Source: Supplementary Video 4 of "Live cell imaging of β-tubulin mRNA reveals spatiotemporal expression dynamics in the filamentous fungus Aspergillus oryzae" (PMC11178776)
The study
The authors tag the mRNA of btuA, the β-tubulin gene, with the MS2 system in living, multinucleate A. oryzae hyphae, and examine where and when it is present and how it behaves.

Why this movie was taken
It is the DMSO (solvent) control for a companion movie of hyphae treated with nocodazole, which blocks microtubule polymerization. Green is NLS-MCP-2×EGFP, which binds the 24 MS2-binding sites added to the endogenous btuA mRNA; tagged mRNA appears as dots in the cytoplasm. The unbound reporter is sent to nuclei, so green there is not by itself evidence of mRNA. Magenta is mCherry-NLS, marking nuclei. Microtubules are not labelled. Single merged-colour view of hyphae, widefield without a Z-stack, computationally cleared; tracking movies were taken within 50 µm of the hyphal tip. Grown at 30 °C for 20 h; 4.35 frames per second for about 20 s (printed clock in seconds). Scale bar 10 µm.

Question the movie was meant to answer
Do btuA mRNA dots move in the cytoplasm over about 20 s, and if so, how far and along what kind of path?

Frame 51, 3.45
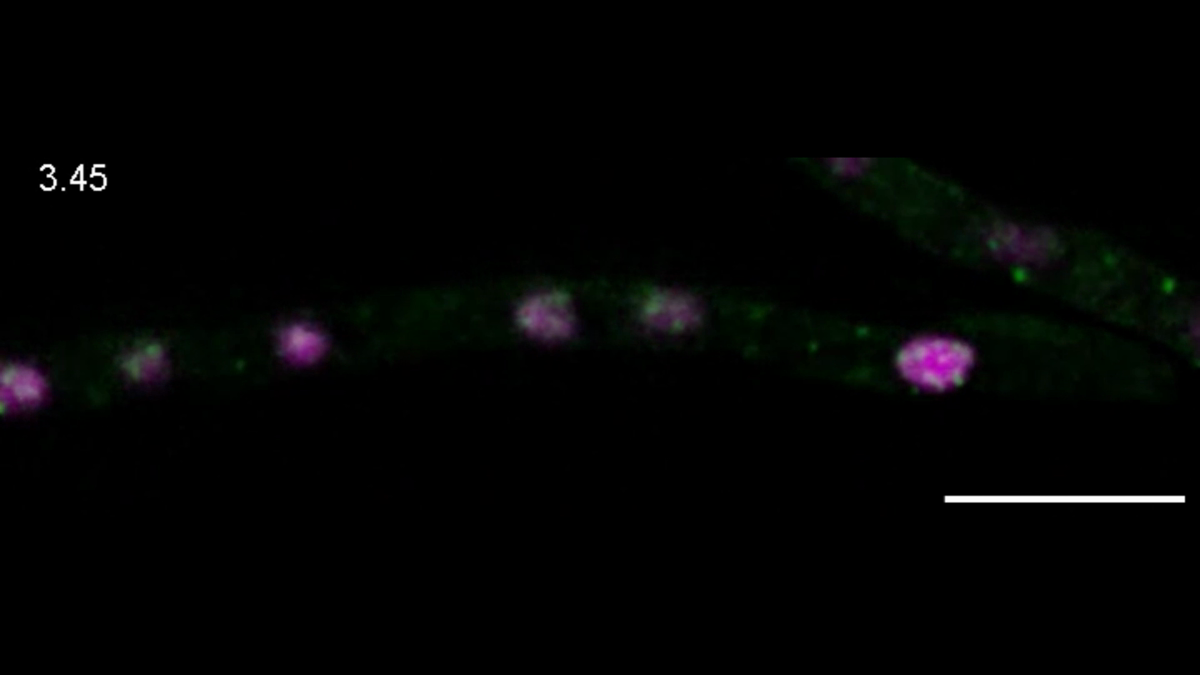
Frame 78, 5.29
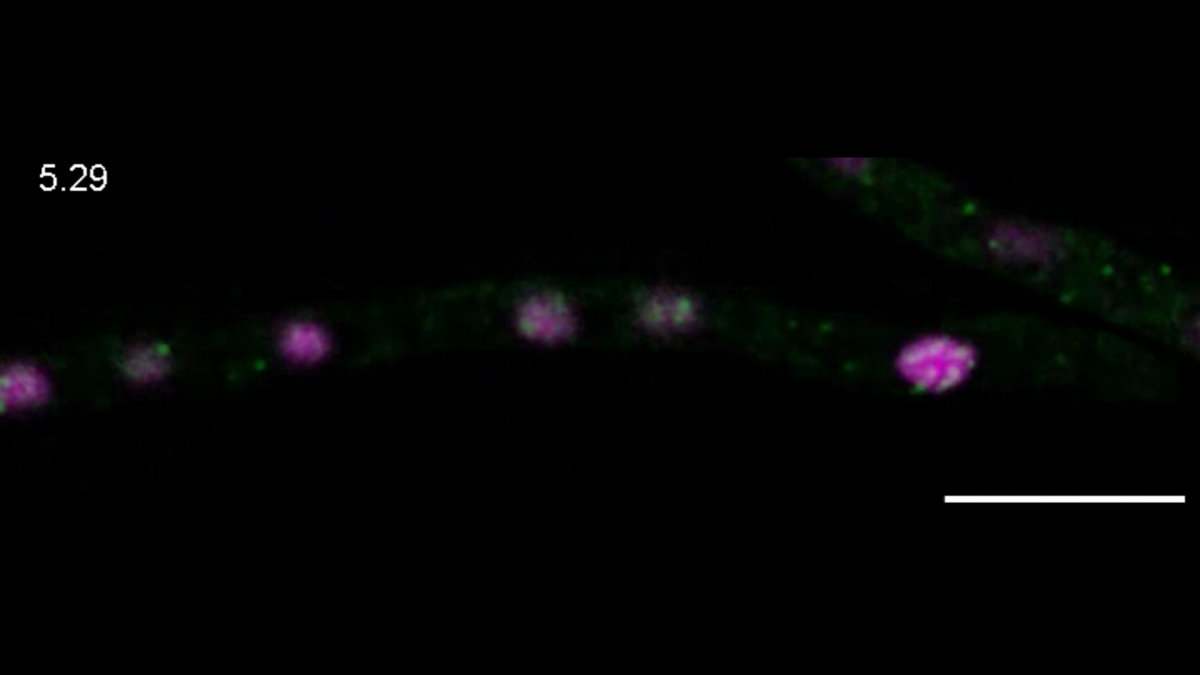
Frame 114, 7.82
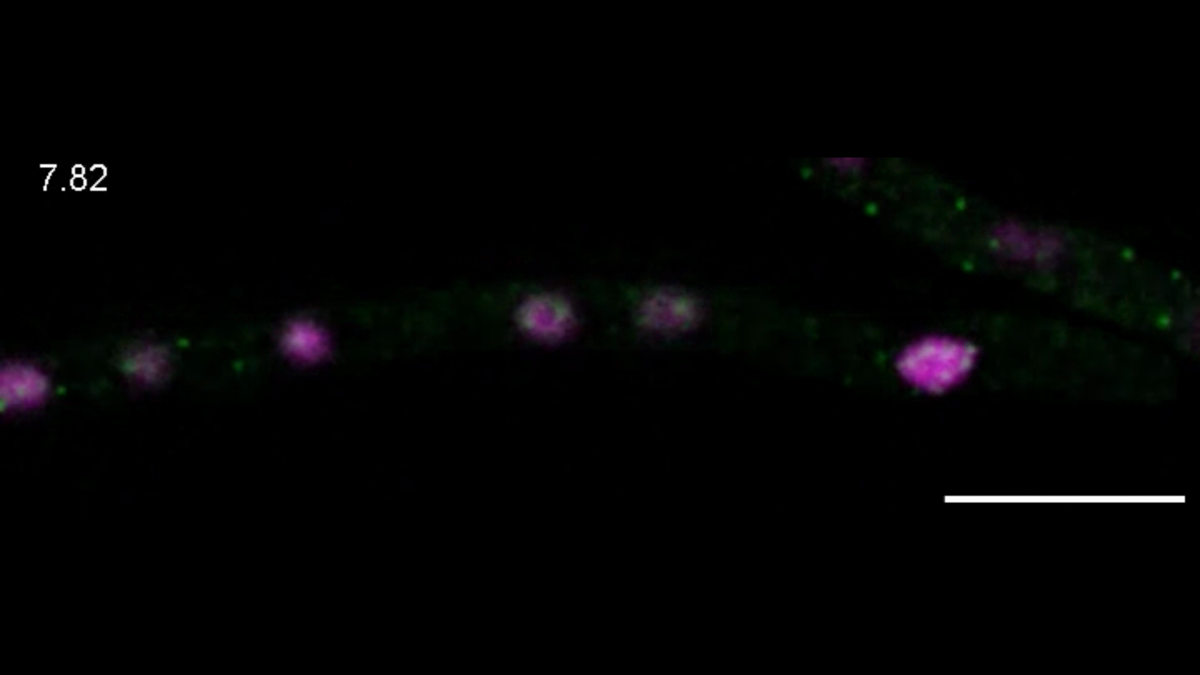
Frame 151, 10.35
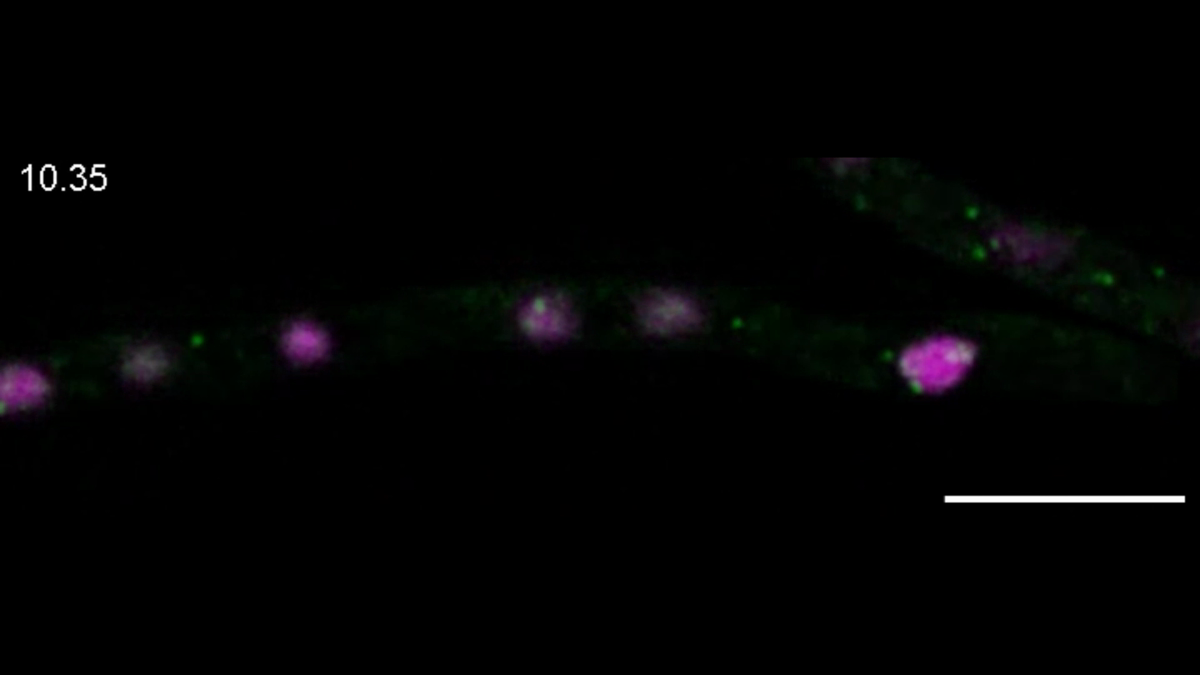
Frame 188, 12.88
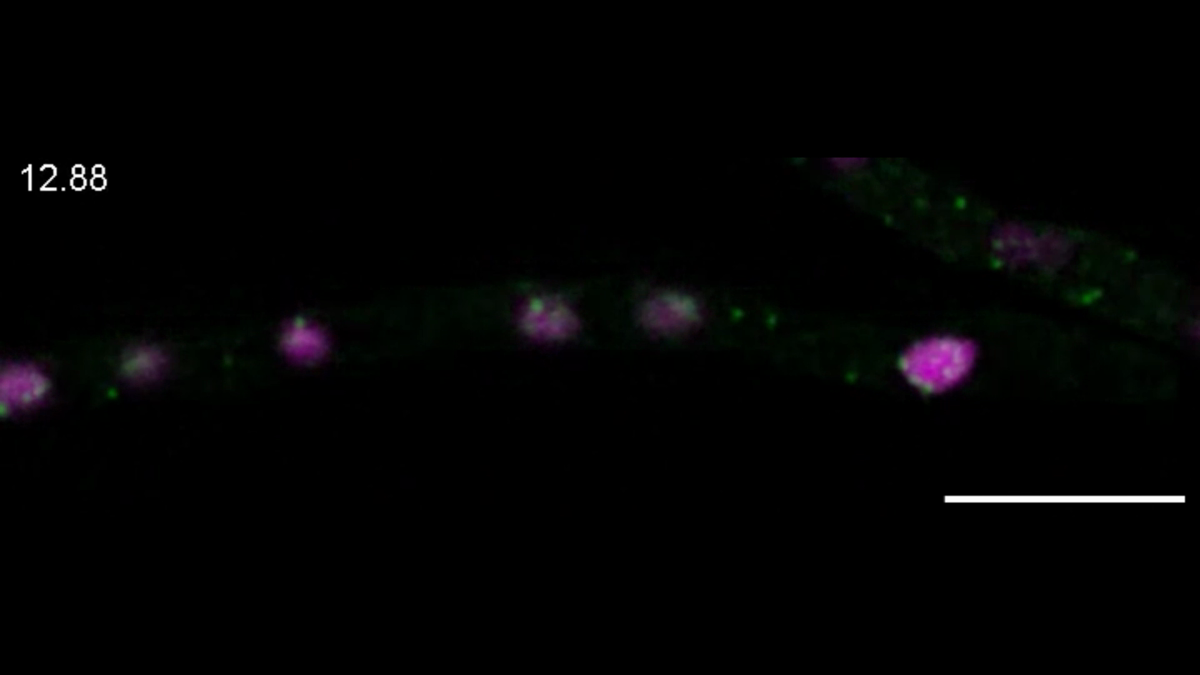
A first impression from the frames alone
One particle jitters for about 10 s inside a region under a micrometre wide. Seen: from 3.68 to 13.80 s a punctum is found in almost every sampled frame at the same site, with positions spread over only about 0.7 µm, although it often shifts a few tenths of a micrometre between samples. Inference: such steps would accumulate to well over a micrometre if independent, so this looks like true confinement or elastic tethering, not merely slow diffusion. It may be held near the cortex, by ER or by crowding between nucleus and cell edge. Successive particles using the same site are possible. This is a distinct behaviour from wandering.

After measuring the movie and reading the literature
One tubulin mRNA dot confined for ten seconds
In one living mould hypha, one fluorescent dot of β-tubulin mRNA kept jumping by tenths of a micrometre yet stayed for ten seconds inside a patch about 0.8 µm wide near the cell edge, more confined than free wandering would usually give, though what held it is unknown.

What holds this dot cannot be tested here: only mRNA and nuclei are labelled, there is no drug that releases ribosomes, and there is one control movie. What follows concerns one dot in one hypha.

A green dot appears at the far edge of the neighbouring hypha at 3.68 s and is last seen there at 13.80 s. I reduced the file to its 86 real images and fitted the dot. It is present in 44 of 45 consecutive images, with no competitor inside its patch, and the kymograph shows one zigzag line. It is never still: a typical step is 0.18 µm and the summed path 9 µm, yet all positions fall within 0.78 by 0.78 µm. The nucleus is about 2 µm away, farther than the first reader's wording suggests.

The first reader asked for a mean squared displacement test. The curve rises to 0.15 µm² within a second and stays flat to nearly six. Short-time mobility is ordinary for this movie, so slowness does not explain it. Of simulated free walks, 0.19% look as confined, or 0.02% with noise capped at its measured limit. Motion along the hypha, where no wall blocks it, is also confined (p=0.005-0.008), and the track before its one missed image is significant alone (p=0.0015).

Several results pull the other way. The dot was picked because it stayed. Correcting 0.19% for 17 tracks gives 3%, for 29 tracks 5%; the along-axis result does not survive that correction. The first half alone is not significant, though short tracks have little power (38% at 16 images). One exchange of particles is not excluded.

Nor is this clearly a separate class. Tracks form a continuum: 3 of 17 here reach p<0.05, but without this dot 2 of 16 is compatible with chance. Under nocodazole it is 3 of 12, two of them touching nuclei, so I make no claim about microtubules.

Tethering to the nucleus is unlikely, since the nucleus moved 0.3 µm without it. Organelle pockets, ER, crowding and polysome load remain inference; Figure 1D shows many dark round spaces in a hypha, which makes pockets plausible.

All five figures and the supplement were opened. Figure 4 tracks the longer hypha, draws compact tracks without comment, and analyses displacement, not confinement. Corralled mRNA is well known: β-actin mRNA plateaus at focal adhesions and is freed by puromycin. What remains new is one instance, in this organism and for this transcript.

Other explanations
1) Free diffusion chosen because it stayed (about 15%): for, corrected p is 0.03-0.05 and parts of the track are not significant; against, whole-track p=0.0002-0.003. 2) Successive particles sharing the site (about 10%): no competing dot is in the pocket, others pass about 0.9-1.3 µm away; amplitude 79±15, range 39-112; a random disc in this hypha is filled in 9% of images, 95th percentile 33%, against 43 of 45 here. One exchange at image 51 or at the 0.5 µm jump between images 31 and 32 is not excluded, but images 16-50 alone already give p=0.0015. 3) Drift, shaking or noise (under 3%): no correlation with the nearest nucleus (0.00, 0.03); 10 other comparisons are small or mixed, with one of 0.63 on 12 points. 4) Tether to the nucleus (under 5% as cause): the nucleus moved 0.29, 0.15 µm and the dot's centre did not follow. 5) Side wall alone: along-axis confinement argues against it, with the correction caveat above. Shares 1-3 are rivals to single-particle confinement; 4-5 are causes within it.

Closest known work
PMC4764586 (opened), nearest: MS2-tagged β-actin mRNA in mammalian cells; corralled motion, MSD plateau, exploration area 0.1 µm² at focal adhesions, less corralled after puromycin. Same: MS2-tagged mRNA, plateau of similar order. Differs: thousands of tracks, drug tests, animal cell. It also cites earlier work for directed, diffusive and corralled classes. Left as new here: only one instance for endogenous β-tubulin mRNA in a filamentous fungus. PMC7326962 (opened): VSV ribonucleoproteins bounce in harmonic traps about 0.1 µm in radius and hop about once per second; viral RNPs, smaller and shorter traps. PMC8637298 (opened): constrained mRNA motion enriched at the B. subtilis periphery, 120 nm circle. Abstracts only: PMC10027447, 400-fold range in GEM diffusion in fission yeast; PMC11347133, confined mRNAs in stress granules. The A. oryzae glaA mRNA study (reference 34) was not found in the open library and could not be checked.

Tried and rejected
Withdrawn from my first version: that microtubules seem not required (3 of 12 nocodazole tracks, two touching nuclei, one dim), and that a persistent edge site generalises the finding. Rejected: repeated video frames, drift, nuclear tethering, linking ambiguity, localization noise up to 0.08 µm, random site occupancy. Checks of the test: wandering and long-range tracks gave p of 0.5-0.99 and simulated confined tracks were detected with 99% power at 45 images. Pooled, 6 of 29 tracks at p<0.05 exceeds chance (p=0.003), but without this dot the main movie's 2 of 16 does not (p=0.19). Some automatic links, such as the 4.25 µm track at x 182, may join two particles. The first run ran out of memory.

